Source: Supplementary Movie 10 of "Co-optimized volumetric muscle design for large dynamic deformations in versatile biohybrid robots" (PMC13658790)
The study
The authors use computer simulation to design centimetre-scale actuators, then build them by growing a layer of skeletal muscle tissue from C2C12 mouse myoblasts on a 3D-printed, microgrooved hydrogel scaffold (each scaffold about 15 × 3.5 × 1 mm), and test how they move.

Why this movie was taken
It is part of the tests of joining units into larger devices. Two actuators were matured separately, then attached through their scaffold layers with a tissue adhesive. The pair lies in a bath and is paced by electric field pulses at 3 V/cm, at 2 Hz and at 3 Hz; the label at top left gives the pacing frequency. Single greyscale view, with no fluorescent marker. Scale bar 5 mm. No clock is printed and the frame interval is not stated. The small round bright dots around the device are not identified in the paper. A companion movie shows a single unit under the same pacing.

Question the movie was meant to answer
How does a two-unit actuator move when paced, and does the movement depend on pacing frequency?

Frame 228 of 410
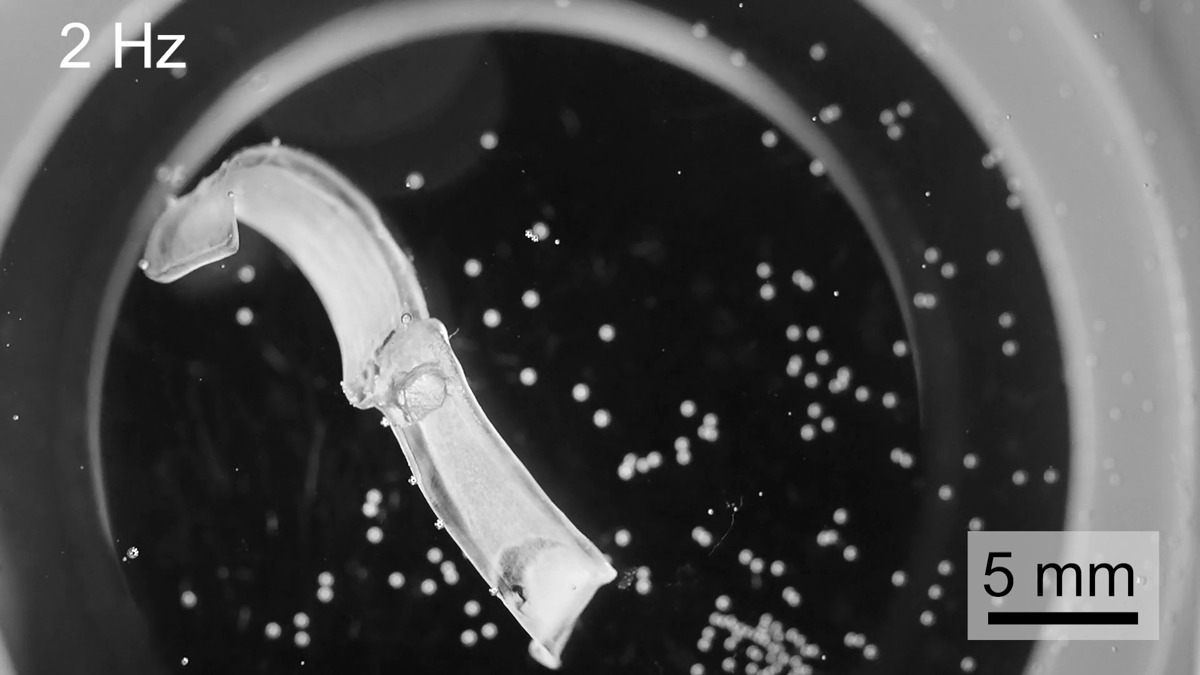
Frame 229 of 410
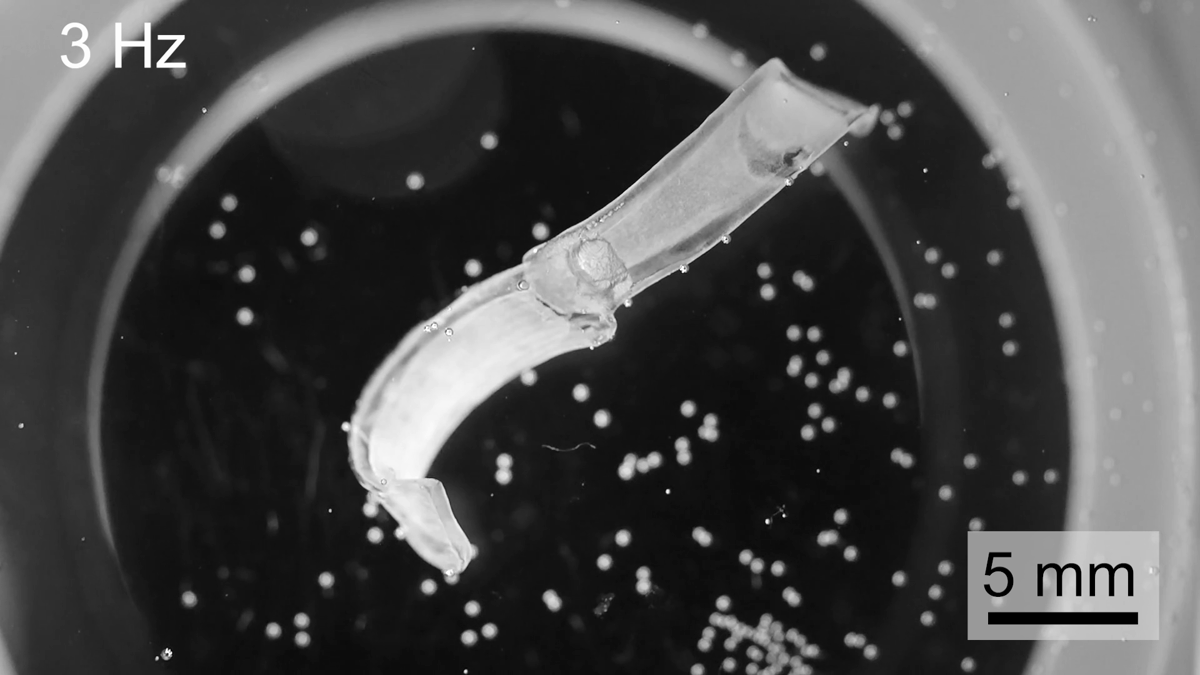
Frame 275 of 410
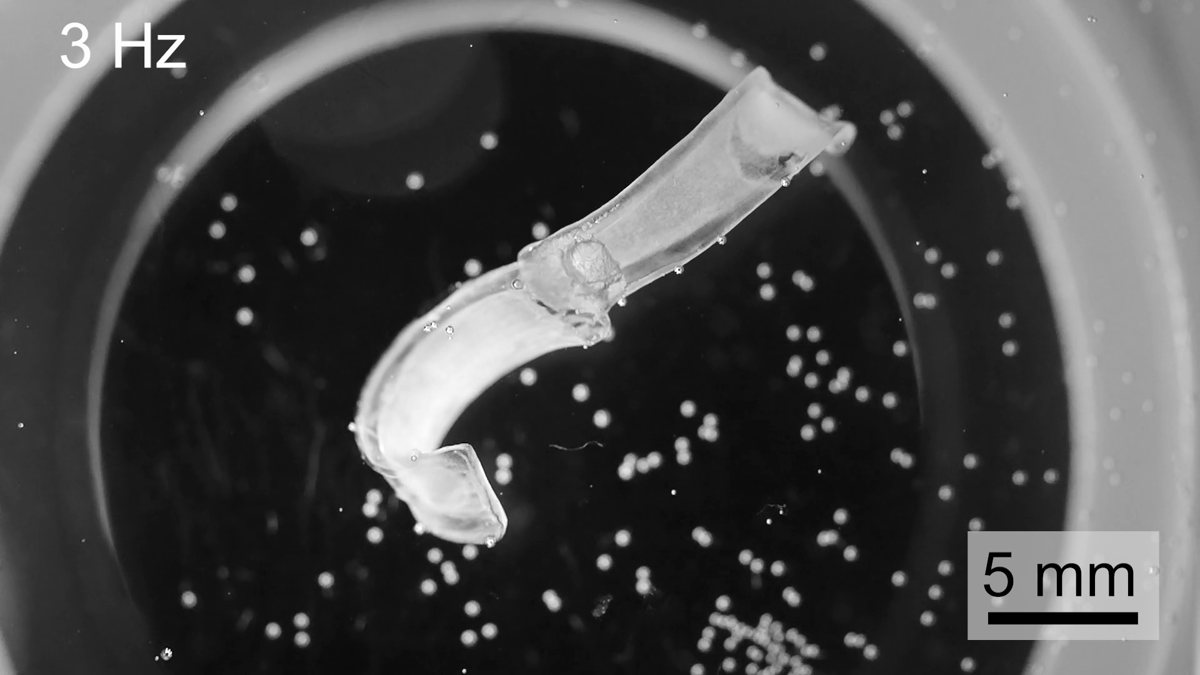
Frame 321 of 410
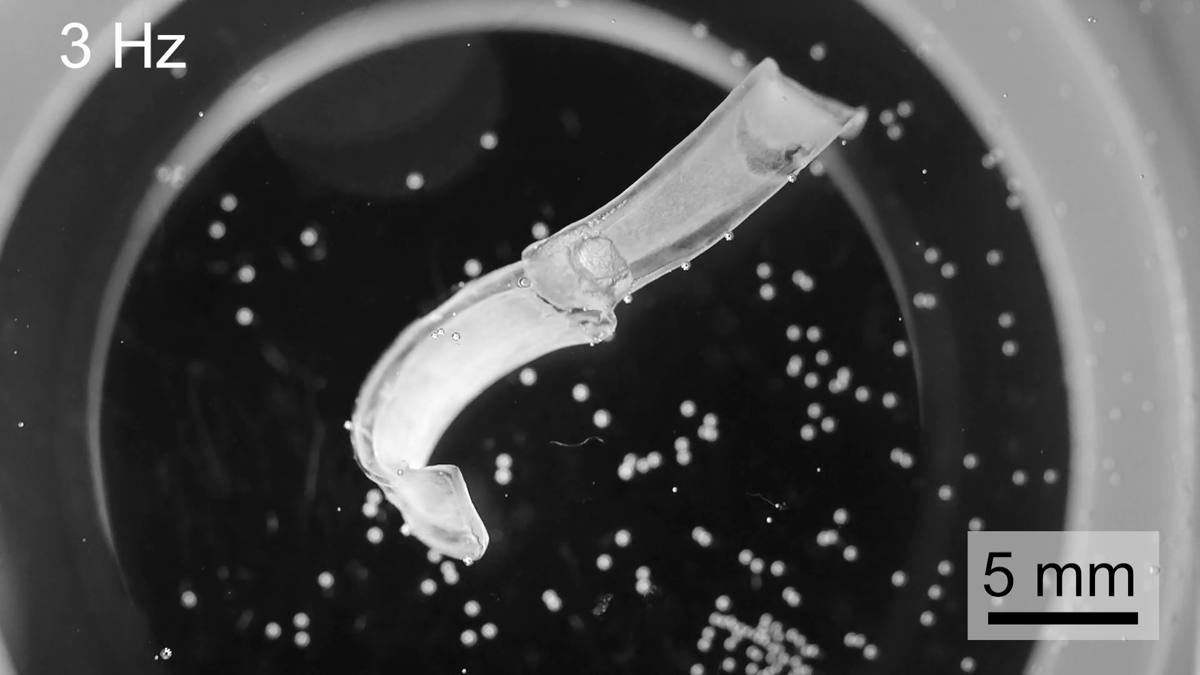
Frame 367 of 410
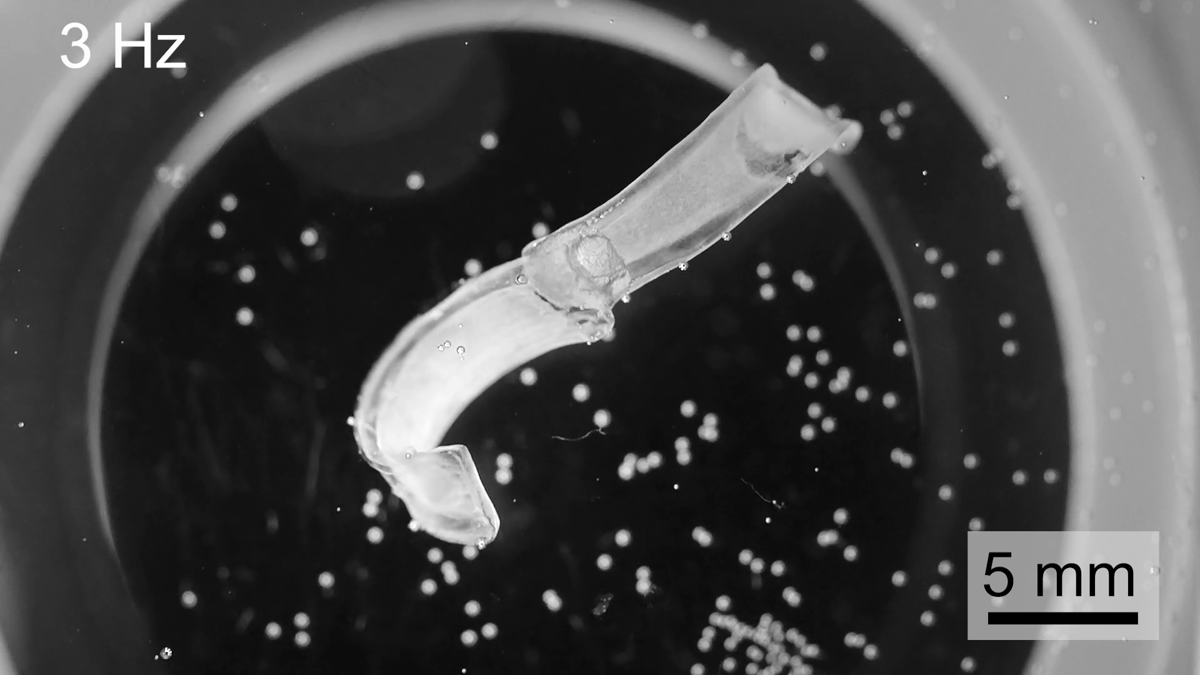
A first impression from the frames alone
Muscle escapes partial summation at a constant 3 Hz: relaxation improves over about fifteen beats. Seen: early 3 Hz twitches start with the tip about 1 mm short of rest and a stroke of 0.4-0.6 mm. With the pacing label unchanged, the tip then reopens to about 0.3 mm short of rest and the stroke reaches about 0.9 mm. A smaller, faster version occurs over the first four beats at 2 Hz. Known: pulse interval and relaxation time together set how much twitches fuse. Inference: relaxation speeds up with recent activity, through faster calcium reuptake, faster cross-bridge release or warming. If so, a short test after pacing starts would underrate this actuator's frequency limit. Freer tip movement, or stress relaxation of gel and tissue, could look alike.

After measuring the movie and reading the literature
Paced lab-grown muscle reopens better after several beats
In one two-part lab-grown muscle device paced at three beats per second, the curved part first stays partly clenched between beats, then over about a dozen beats reopens faster and further so that its stroke more than doubles; whether the muscle itself relaxes faster was not tested.

What was not tested comes first. Nothing in the movie measures force, calcium or the stimulator, and no passive scaffold was driven for comparison. The only other movie that could be tested shows no such gain in 0 of 2 single units, though these already reopen fully and were probably not filmed from the first pulse.

What is seen, in one device: at 3 Hz the curved unit contracts 1.41 mm on its first beat, then reopens less and less for several beats, staying up to 1.35 mm short of rest with strokes under 0.5 mm. Over the next 10-12 beats it recovers to 0.33 mm short, with strokes of 1.0 mm. Peak reopening speed rises about three-fold, also after division by displacement from rest. A weaker version occurs at 2 Hz, so 2 of 2 recordings of this device. The first reader's observation holds, with the added slide before the recovery.

The favoured cause is that twitches shorten with repetition and so sum less. It fits the slow reopening of the first contraction and the slow reopening from deeper bends, where recoil should be greater. Several results speak against reading all of it that way. Troughs also drift open. One beat, 280-288, brings an abrupt gain, though nothing is seen coming loose. The straighter unit gains stroke mainly by contracting deeper, with little better reopening until late, which suggests changing recruitment or coupling there. One single unit follows only every second 3 Hz pulse, and in this device the curved unit gives no separate stroke near frame 238 while the straighter one does. The curved unit's first two onsets are 2-3 frames early against the later grid, so a perfectly even start is likely but not proved.

The paper partly shows the effect: Supplementary Fig. S16E,F plots open length climbing at both rates. There minima climb almost as much, and a single construct in S16C,D drifts likewise, which favours some creep. Fig. S17 shows contraction time only. The text read does not discuss it. Fig. 8 was not available to open.

The kind of behaviour is known as sag. PMC5358005 describes it in mouse muscle and argues for a cause after the calcium signal, so faster calcium reuptake is one disputed candidate. What is left as new is the setting: one C2C12 actuator, at a rate as low as 3 Hz. No such report turned up, in a limited search.

Verdict: the observation is real; the cause is about even odds; the claim covers this one device. That a test in the first seconds underrates it is true of the curved unit's stroke from the third beat on, but not of the first beat, which is the largest.

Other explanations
1. Creep of gel and tissue, alone or as main part: about 17%. For: troughs drift open; in Supplementary Fig. S16C,D a single construct drifts open in maxima and minima together with little change of stroke, and in S16F maxima rise about 0.95 mm while minima rise about 0.75 mm (read by eye). Against: a plain baseline drift does not raise stroke or normalised reopening speed as measured in the clip. 2. Friction or contact in the dish being freed: about 13%. For: abrupt gain at 280-288; slow shift of joint and outer bead by about 0.2-0.3 mm. Against: nothing seen coming loose; the tip moved 1.4 mm on the first beat; the 2 Hz recording lies elsewhere in the dish. 3. Changing capture or recruitment: about 12%. For: the curved unit gives no separate stroke near 238, the straighter unit contracts deeper with time, and one of two single units answers only every second 3 Hz pulse. Against: curved-unit stroke is 1:1 from the second onset on. 4. Changing pulses at the start: about 8%. For: first two curved-unit onsets 2-3 frames early. Against: the straighter unit strokes about every 8.3 frames from the start and a function generator was used. Pulse strength is not recorded.

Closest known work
Nearest, opened (passages): PMC5358005, mouse EDL and soleus. Same: strong summation early in an unfused train, then shorter twitches and less summation at constant rate; it also cites shorter contractions in repeated twitches (Krarup 1981; Smith 2014) without a shorter calcium transient. Differs: native muscle, isometric force, no actuator stroke. Opened (passages): PMC3827760, human quadriceps, faster twitch relaxation after a maximal contraction; different trigger. Not opened: PMC10284414, model of sag in cat fast muscle; PMC5021327, unfused tetani as sums of unequal twitches. Left as new: only the setting, one C2C12 actuator at 3 Hz. No such report surfaced in checks, a title-and-abstract search.

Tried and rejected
First tip template jumped late in the clip and was replaced. 2 Hz far-end track jumped and is not used; the 2 Hz corner-joint track is noisy early, so tip-joint is used. Static-dot noise test failed. Inspection for a visible release at 280-290 found none. The idea that both units show the same faster reopening was dropped: the straighter unit gains mainly by deeper contraction.

